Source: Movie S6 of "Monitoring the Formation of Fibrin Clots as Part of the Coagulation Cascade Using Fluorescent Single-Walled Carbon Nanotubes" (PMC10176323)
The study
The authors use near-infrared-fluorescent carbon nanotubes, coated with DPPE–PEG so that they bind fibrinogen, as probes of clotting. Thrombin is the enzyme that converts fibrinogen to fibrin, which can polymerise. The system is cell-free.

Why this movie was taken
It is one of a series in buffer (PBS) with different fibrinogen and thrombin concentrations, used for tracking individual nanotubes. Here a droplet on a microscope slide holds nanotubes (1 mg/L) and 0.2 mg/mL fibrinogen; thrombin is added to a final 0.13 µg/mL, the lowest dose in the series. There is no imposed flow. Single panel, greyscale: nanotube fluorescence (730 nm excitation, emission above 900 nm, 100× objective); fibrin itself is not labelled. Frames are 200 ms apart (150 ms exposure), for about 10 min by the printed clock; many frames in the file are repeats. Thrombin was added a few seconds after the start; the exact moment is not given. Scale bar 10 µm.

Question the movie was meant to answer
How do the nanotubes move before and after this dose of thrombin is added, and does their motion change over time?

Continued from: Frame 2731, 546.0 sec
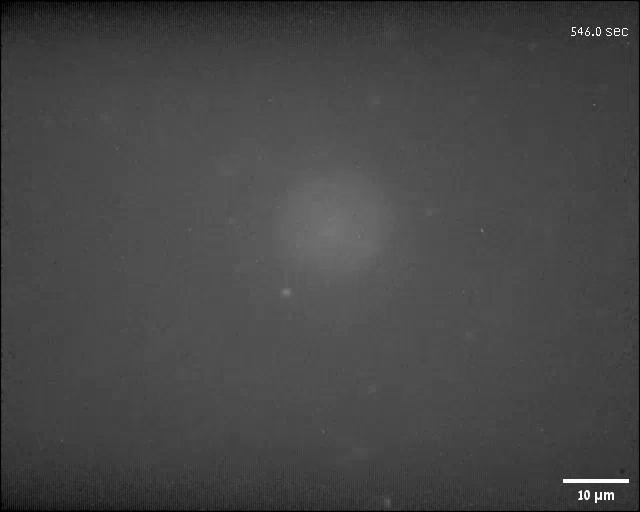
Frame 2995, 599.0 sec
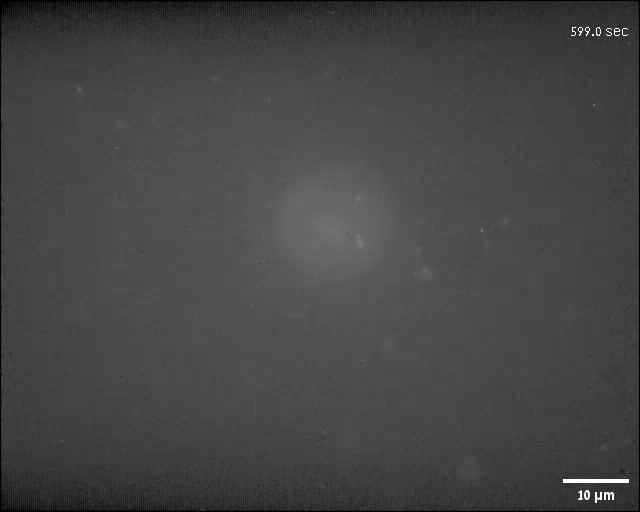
By the end of the movie, about 576 s after the probable thrombin addition, fibrin has not set around the nanotubes in this plane. The drift has died away, and they still shift by about 2 µm each second, a diffusion near 1.5 µm²/s, with none staying in place for 5 s. A bright one within the glow at 580 s wanders about 8 µm by 587 s and is gone by 590 s.

A faint nanotube beside the glow might seem to stay near one place from 564 to 581 s, but followed each second it moves off by 566 s and is lost, and the spot seen there at 581 s is another arrival. There is thus no late sign of a nanotube held by oligomers or fibres. Those gathered near the glow at 599 s are newcomers.

Only about seven bright nanotubes per view remain in focus, roughly a tenth of the number just after the addition, but those left are mobile. Overall, nanotube motion shows no lasting arrest beyond brief flows, and at most a mild slowing of about a third. Soluble or sparse fibrin, or too little active thrombin, would all fit.

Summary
Thrombin clips fibrinopeptides from fibrinogen, and the resulting fibrin monomers can assemble into protofibrils and then a gel. Fibrin is unlabelled here, so the fibrinogen-binding nanotubes report on it only through their motion. From 0 to 22 s they diffused as in a liquid, with almost no shared drift. At 23 s they streaked along one diagonal and the field dimmed by about a third, lastingly, probably because thrombin was pipetted in. The fast flow had largely stopped by 24 s, too soon for clotting to be the cause, and a shared drift of about 3 µm/s faded to below 0.5 µm/s by about two minutes. From then to 599 s the nanotubes kept wandering about 2 µm each second, and none stayed within a micrometre for 5 s. A second disturbance at 537 s brightened the field by about 5% and started a drift of about 2 µm/s that had ended by about 546-560 s. No strands or lasting clusters appeared. The fluid therefore did not gel in this plane within about 576 s. Low thrombin activity, uneven mixing, slow assembly or sparse fibrin could each explain this, and the movie cannot separate them.

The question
The nanotubes were mobile before the probable addition and stayed mobile afterwards. Their motion over one second, with early drift removed, corresponds to diffusion of roughly 1.5-2.5 µm²/s before thrombin, about 2 µm²/s in the next few minutes and about 1.5 µm²/s after about 230 s. The small fall is not seen in every group of nanotubes, bright or faint, so this dose caused no arrest and at most a mild slowing, of about a third or less. The measure can detect clotting: in another movie of the series, whose dose I do not know, nanotubes became fixed within seconds of the addition, and in a second one they slowed about twofold or more over a few minutes while staying mobile. The addition time is inferred from the flow and dimming at 23 s. Steps shorter than a second were not followed.

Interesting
First, bright nanotubes in focus fall steadily, from about 70 per view just after the addition to about seven at the end. The fall is clear, its cause unknown. It need not mean clotting: in the movie with arrested nanotubes, the trapped ones themselves dim to about a fifth over nine minutes, and in another the number recovers as the field brightens. Bleaching, focus drift, adsorption or uneven mixing are possible. Scanning in depth, and a no-thrombin control, would test it.

Second, some bright spots, probably aggregates, diffuse two to four times more slowly (followed at 3-11, 137-150, 255-275 and 309-315 s). One is present before thrombin, so size is a likelier cause than bound fibrin oligomers; confidence is moderate. Comparing sizes with and without thrombin, or with the polymerisation-blocking peptide GPRP, would help.

Third, fluid still flows as a whole at 537-545 s, fairly surely, so a field-wide stiff gel is unlikely in this plane. Weak or local fibrin remains possible. Repeating in a sealed chamber with labelled fibrinogen would test this.

